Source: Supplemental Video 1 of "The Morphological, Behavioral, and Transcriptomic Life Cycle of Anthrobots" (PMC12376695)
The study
The authors grow Anthrobots, multicellular spheroids that self-assemble from genetically unmodified adult human airway epithelial cells (NHBE) and can carry motile cilia on their outer surface. They describe how the bots form, mature, age and die, and how they respond to mechanical damage.

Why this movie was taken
It belongs to the damage experiment. Bots between days 2 and 11 after release from Matrigel were placed in differentiation medium in round-bottom ultralow-attachment wells, injured with a hypodermic needle, and imaged immediately after the needle was withdrawn. Stated imaging: one frame every 2 s for 10-20 min, 10x objective, Zeiss Axio Observer with a monochrome camera. Single grayscale panel, apparently transmitted light; no fluorescent marker is described. No clock, scale bar or labels are visible in the frames supplied. The file caption gives no detail; the exact age of this bot, the playback interval and whether it is the day 4 bot shown in the paper's figure are unsure.

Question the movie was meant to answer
What happens, if anything, to the shape of an Anthrobot in the minutes after it is damaged with a needle?

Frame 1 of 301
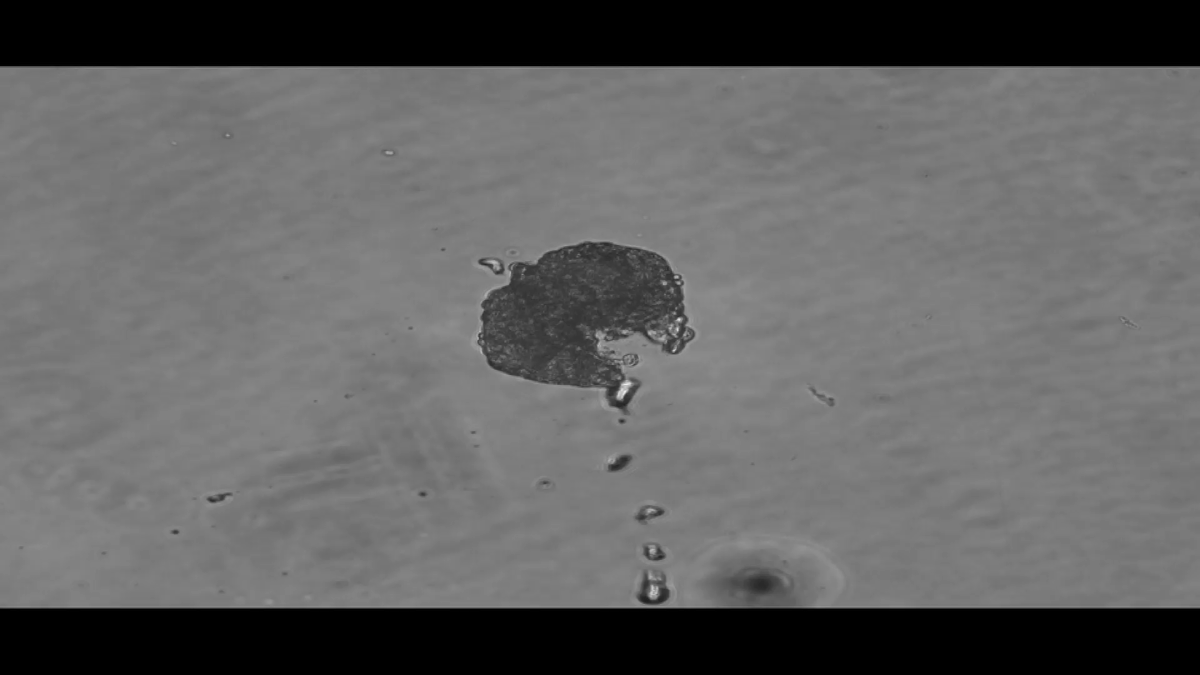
An Anthrobot is a small, closed piece of human airway epithelium. Known from other work, the spheroid grows from airway basal progenitors, and after release from Matrigel its ciliated cells can face outward and propel it. Cadherin junctions linked to actomyosin hold neighbouring cells together and carry tension around the curved sheet, while tight junctions seal it. The experiment asks what this tissue does when a needle breaks that continuity: stay open, fall apart, or pull itself closed within minutes, too fast for cell division to contribute much.

Here the bot has just lost part of its wall. A deep gap opens to the medium, turning a probably near-round body into a C shape with two lips. The intact margin is smooth and tightly packed, so cell-cell adhesion is holding there, whereas the wound edge is ragged, with rounded cells hanging loosely in the gap and clustered on one lip, probably torn from their neighbours. A shallower notch on the opposite side may be a second injury or an older irregularity. The refractile pieces lined up outside the wound could be needle-track debris or scraped plastic rather than tissue. Cilia are not resolved, and one frame cannot show whether the lips are already moving.

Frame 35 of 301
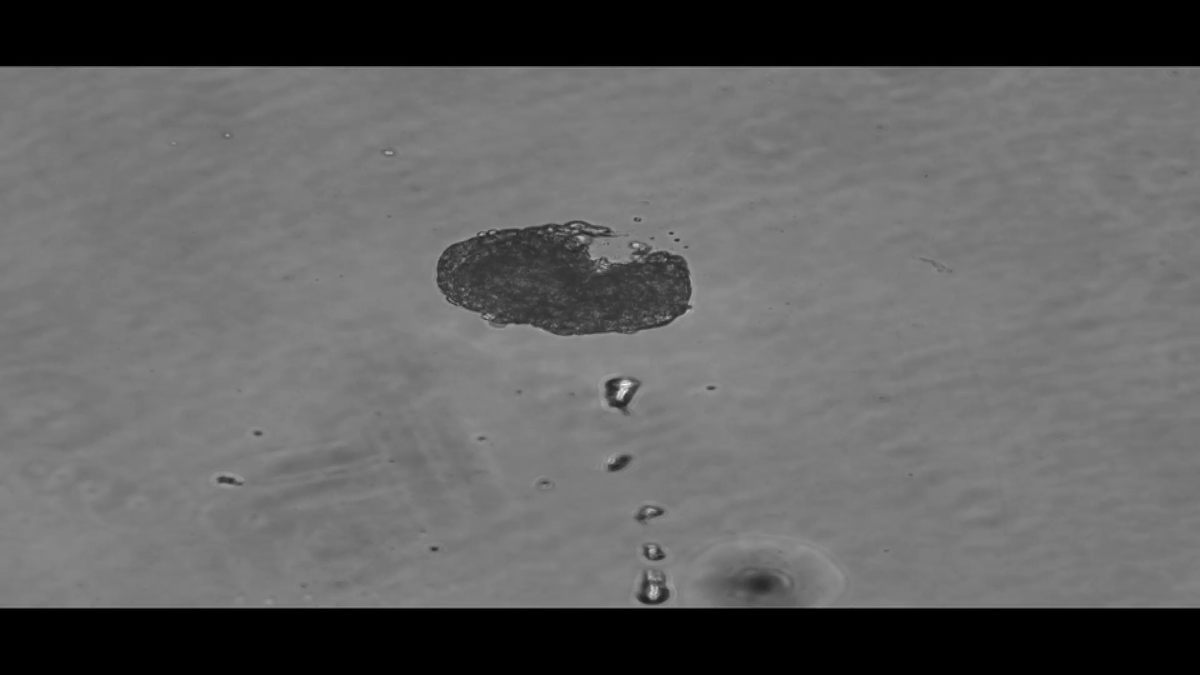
The wounded bot spins but does not yet close. It turns through about 100° in the plane, at roughly 2° per second to begin with and under half a degree per second by the end (at one 2 s acquisition per movie frame). Surviving cilia could drive this, as could the disturbance left by the needle. Free particles drift past at a nearly constant speed, so a steady stream alone would not explain a fading spin unless the bot is swinging into a resting orientation. The refractile pieces stay put as the bot leaves them, which supports debris stuck to the plate.

The body seems to relax from a C into a long bean, but the picture is stretched about 1.8-fold along one axis, and a turn inside that stretch explains the lengthening. In true proportions the tissue stays broad, keeps nearly the same length, and its gap stays about a quarter of body length deep. The two lobes spread by only about 4°, so any elastic recoil after cutting is small here, or was over before filming began. One lip, which appears to touch a refractile piece at first, comes free and rounds off, as adhesion and cortical actomyosin would favour. The other keeps a thin strand of loosely joined cells, and the torn cells have not been drawn back in.

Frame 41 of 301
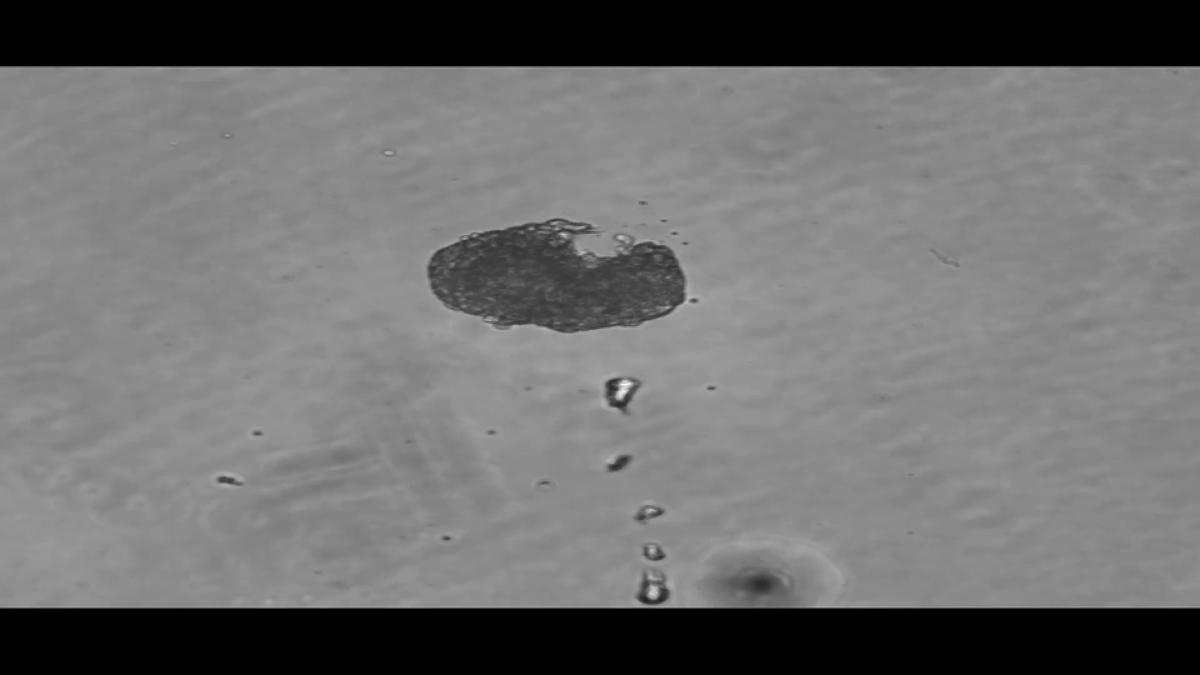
The bot keeps its wound open while it turns about 8° further, and repair has made little visible progress in these roughly 12 s (assuming one 2 s acquisition per movie frame). The two lobes hold nearly the same angle to each other. They may be near mechanical balance, before any active contraction pulls the lips together. The lips are at most slightly closer, by about a hundredth of their spacing, no more than measurement scatter could explain.

The whole tissue carries both lips and the rounded cells in the gap around together. Those cells therefore seem still tethered, directly or by matrix or mucus, whereas the small free particles beside the wound drift off.

What powers the turn is unclear. Free particles on both sides drift in broadly the same direction, at least as fast as the bot's edge, which favours a stream through the medium. The bot's own shift, about a thirtieth of its length toward the strand-bearing lobe and not with that drift, leaves room for ciliary thrust.

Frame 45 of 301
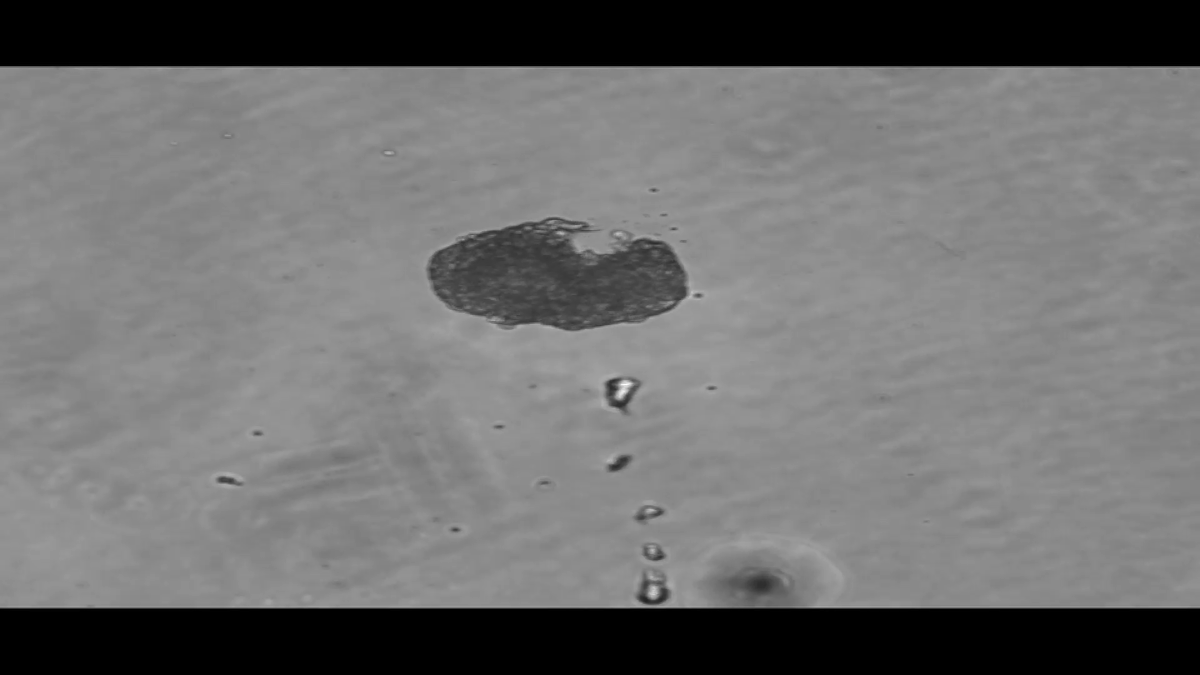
The wound stays open with no measurable repair over these roughly 8 s. The strand-bearing lip, the opposite lip and the rounded cells between them keep nearly the same spacing while the whole tissue turns by only two or three degrees. That cohesion suggests adhesion still couples the two lobes, and any actomyosin contraction at the wound edge is too slow or too weak to show yet.

Free particles on opposite sides of the bot keep drifting in broadly the same direction, as in a stream through the medium. The bot barely moves with it. It is probably heavy enough to rest on the well bottom, or lightly stuck there, and uneven drag around a contact point could turn it; ciliary thrust remains possible. Particles just outside the wound lag behind those farther out, as expected near a slow-moving surface.

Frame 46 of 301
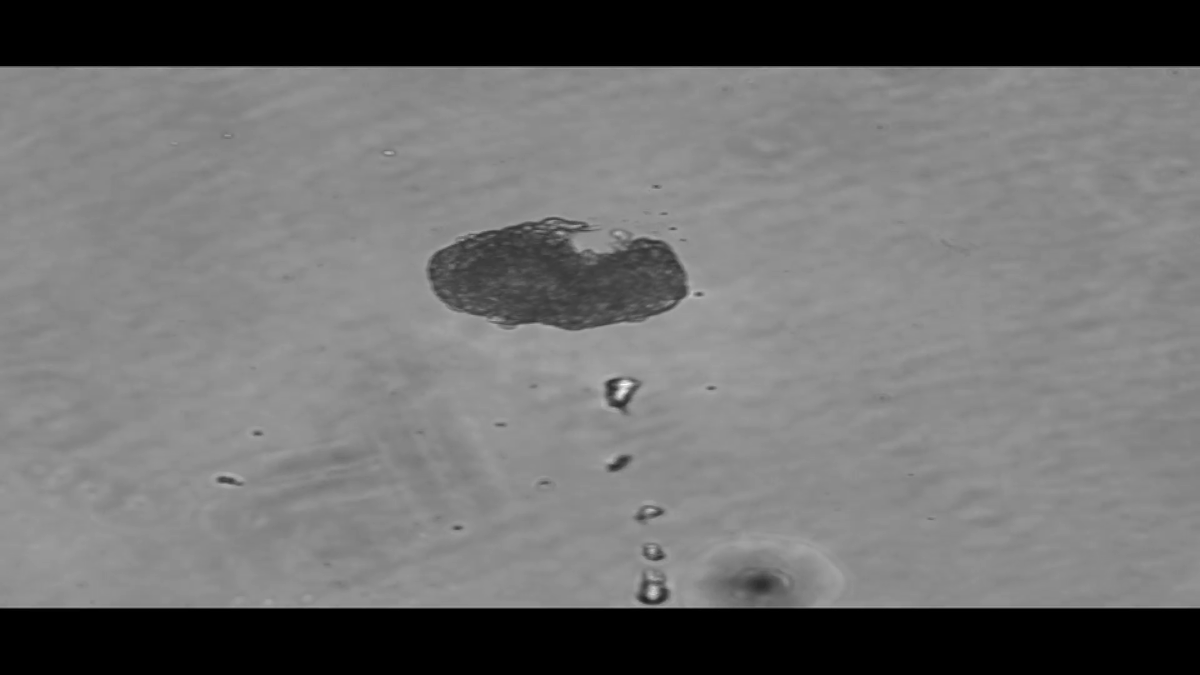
The bot does not visibly change over this single step, about 2 s if each movie frame is one acquisition. Both lips, the loose strand and the rounded cells in the gap hold their positions, and any turning is too small to separate from frame-to-frame jitter. So the two lobes are neither springing apart nor being drawn together at a rate that shows in seconds. That is unsurprising: in other epithelia, assembling and contracting actomyosin at a wound edge usually takes minutes, so a still outline does not mean repair has not begun inside the cells.

The particles are not all drifting. A few, including one just outside the wound, creep in a shared direction, while others far from the bot stay put, probably settled on the well floor. This fits a weak flow that leaves settled material in place, and the bot, resting or lightly stuck, may resist it in the same way.

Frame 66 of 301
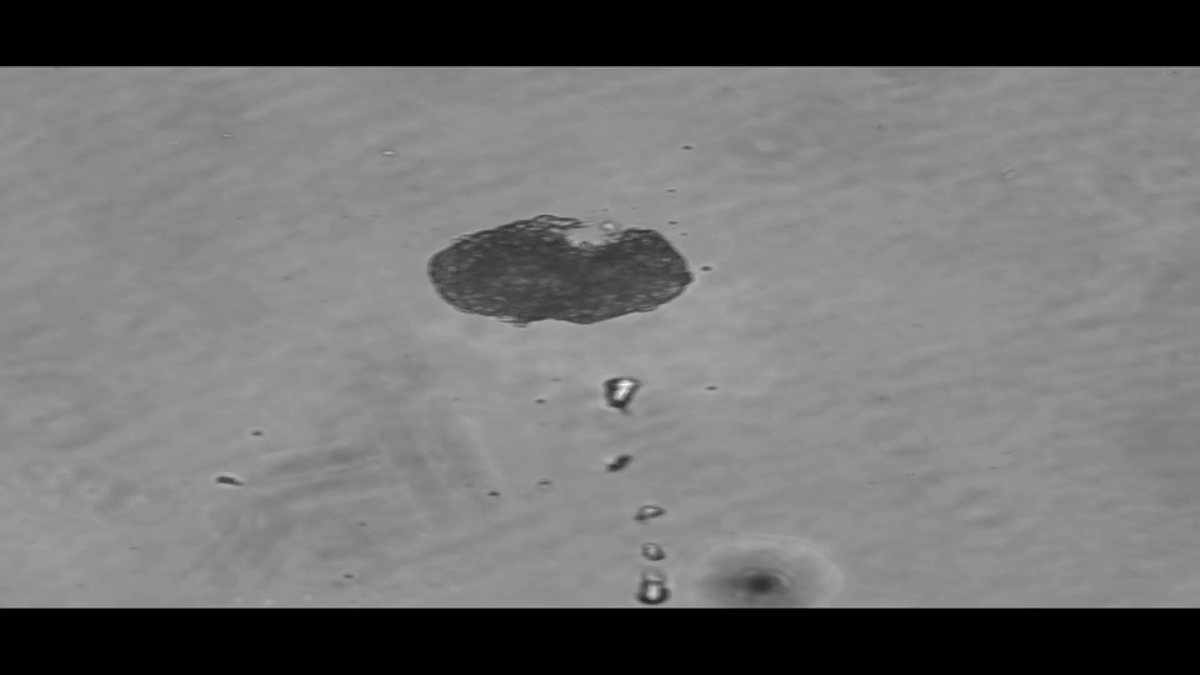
The bot is starting to draw its wound in, the first closure I would credit. Over about 40 s (at one 2 s acquisition per frame), the two lobes fold toward each other by about 2° and the lips come roughly 3-4% closer, while the gap becomes slightly shallower. The change is gradual, and any recoil pushing the lobes apart has given way. Actomyosin tension in the injured cells, or adhesive tissue rounding up to reduce exposed surface, could pull this way within a minute; tissue pried open by the needle could also be relaxing back.

The evidence is still modest. The whole tissue also turns by about 7°, and a dark bump comes into profile on the far end of the lobe beside the rounded cells, so a slight roll could mimic part of the shallowing. The rounded cells travel with their lip, still apparently tethered. Free particles keep streaming past while the bot stays in place, as a weak flow would predict.

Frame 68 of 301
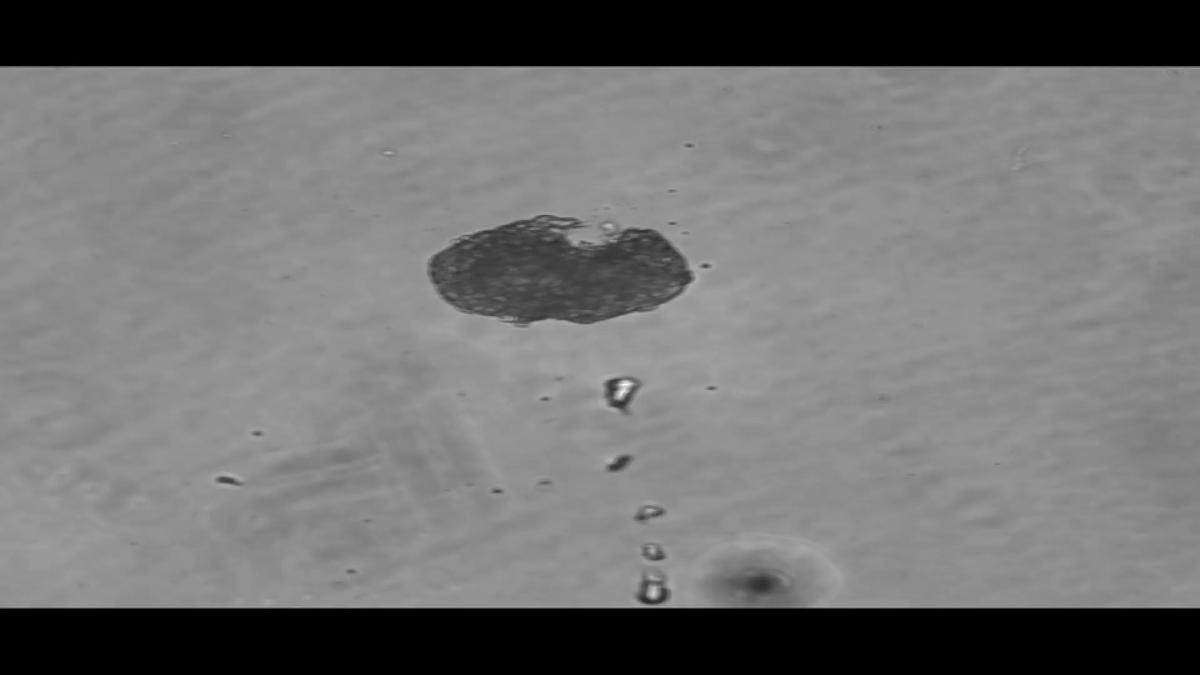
The bot holds its shape over these roughly 4 s (at one 2 s acquisition per frame). Both lips, the loose strand, the rounded cells in the gap and the wound floor keep their positions, so the possible closure I noted earlier is neither advancing measurably nor springing back. If actomyosin or tissue surface tension is pulling the wound in, it works too slowly to show in seconds, as expected for a dense, viscous cell mass.

The dark bump on the lobe beside the rounded cells stays with the bot, so it is probably attached tissue or adhering debris. A particle just outside that bump only creeps alongside, slightly slower than free particles elsewhere drifting in a broadly shared direction. In other airway epithelia, beating cilia usually drive much faster surface flow, so there is no sign of strong ciliary pumping at this spot, though cilia remain unresolved and could be active elsewhere.

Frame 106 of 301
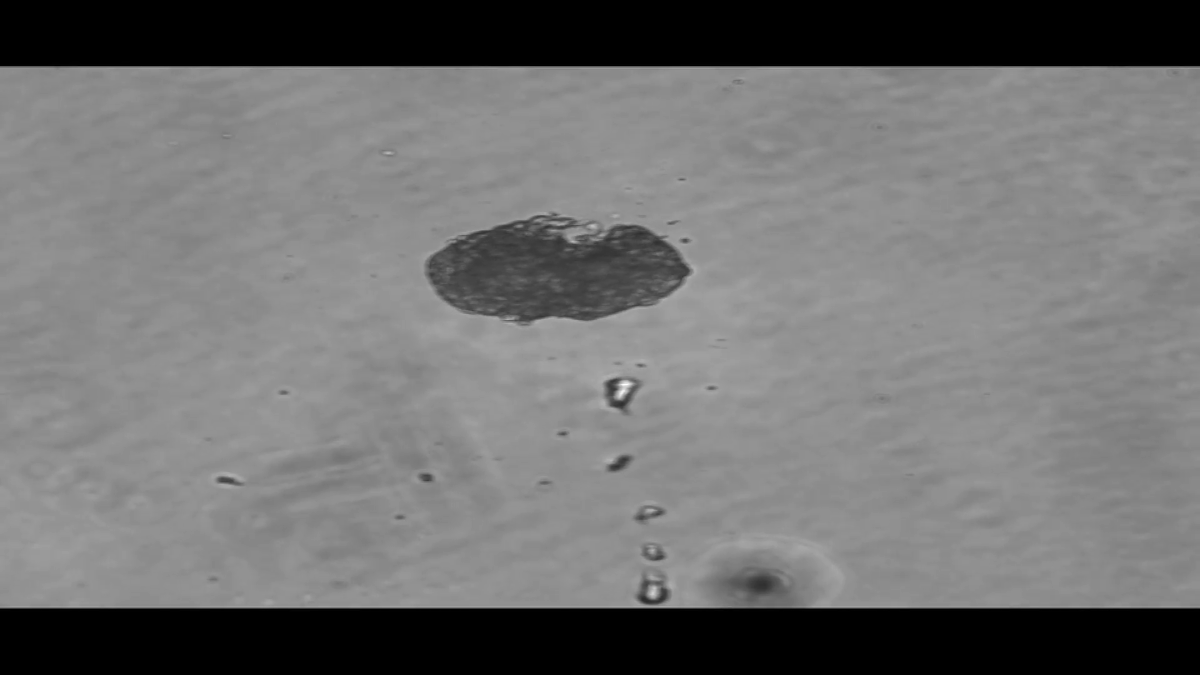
The bot is now drawing the wound in, which strengthens the earlier hint of closure. Over about 76 s (at one 2 s acquisition per frame), the two lobes fold together by nearly 5° and their lips come about 6% closer, carrying the rounded cells toward the strand-bearing lip. The open space shrinks, and cell outlines partly fill it, most clearly in the second half. The whole tissue turns only about 3° and keeps its overall length, so closure is local, not a contraction of the whole body, and more than a roll alone would give. Actomyosin tension at the wound edge, adhesion pulling exposed cells back into contact, or slow elastic return of the lobes is probably responsible. This is too fast for proliferation, but loose cells folding over the gap in projection could exaggerate the filling.

A particle beside the moving lip's lobe slides along it toward the wound faster than the tissue surface, while particles farther out stream in a different direction. Surviving cilia could drive this, but so could passive flow bending around the bot.

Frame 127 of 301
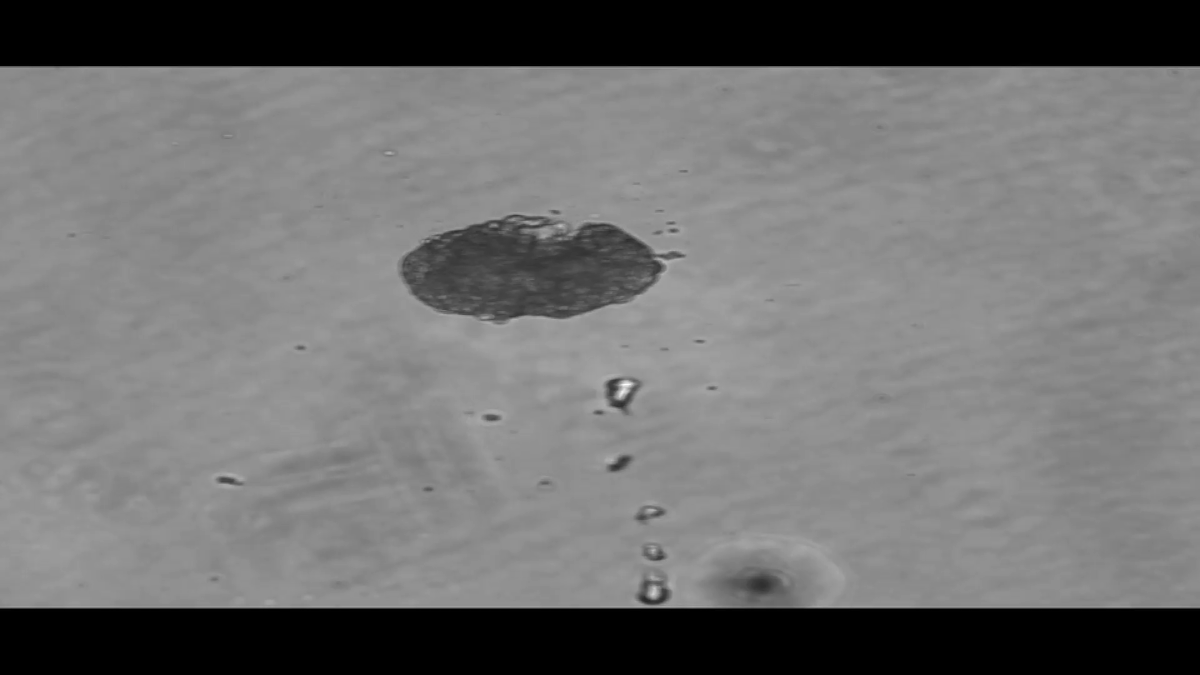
The bot has started to travel, moving about a tenth of its length over roughly 42 s (at one 2 s acquisition per frame). It starts slowly and speeds up midway, with the strand-bearing lobe leading. Free particles upstream and along the intact side drift the opposite way, so my picture of a resting, lightly stuck bot no longer holds. Moving against the flow makes ciliary thrust a likely cause, though cilia remain unresolved and a return current near the well floor could contribute. Even its fastest stretch, about half a percent of body length per second, would be slow beside the 5-50 µm per second reported for motile Anthrobots up to 500 µm across [PMC10811512].

At the trailing end, a thin piece emerges beside the dark bump and at first stays almost where it is as the tissue slides away, while the bump stays on the tip. A smaller piece likewise comes free of the margin beside the wound. Both could be shed cells or mucus, or debris uncovered from beneath the bot.

Closure continues only modestly. The lips come about 2% closer across a still visible pocket, while body length barely changes. Slow edge contraction fits, but loose cells overlapping in projection could look the same.

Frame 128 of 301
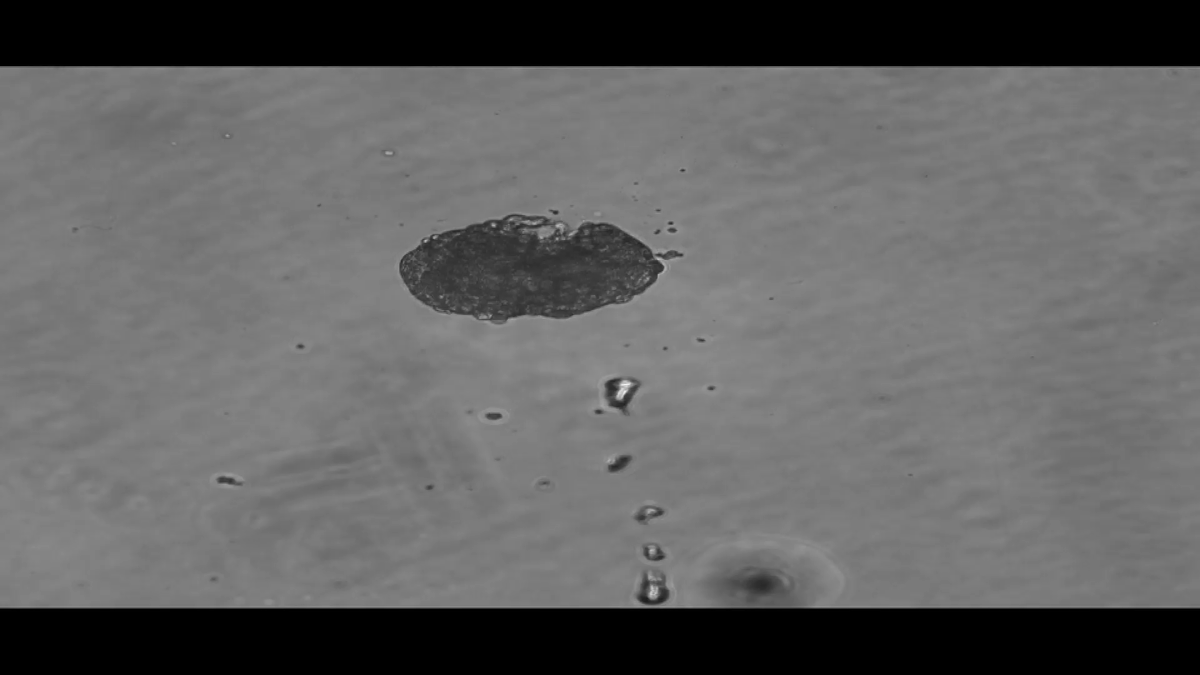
The bot does not measurably change over this single step, about 2 s if each movie frame is one acquisition. Its outline, both lips and the wound pocket coincide within about the travel expected at its recent pace, so this step cannot show whether it is still swimming or has paused. The tissue looks crisper only because the picture sharpened, so the small rounded bulges now clearer along its margin should not be read as new blebbing or shedding.

The sharper view does refine the anatomy. The loose strand arches over the translucent pocket toward the rounded cells, leaving a narrow notch beside the opposite lip. Loose cells may therefore be bridging part of the wound while its floor remains unfilled, though overlap in projection could look the same. The dark bump still sits on the trailing tip, and the thin piece beside it is clearly separate.

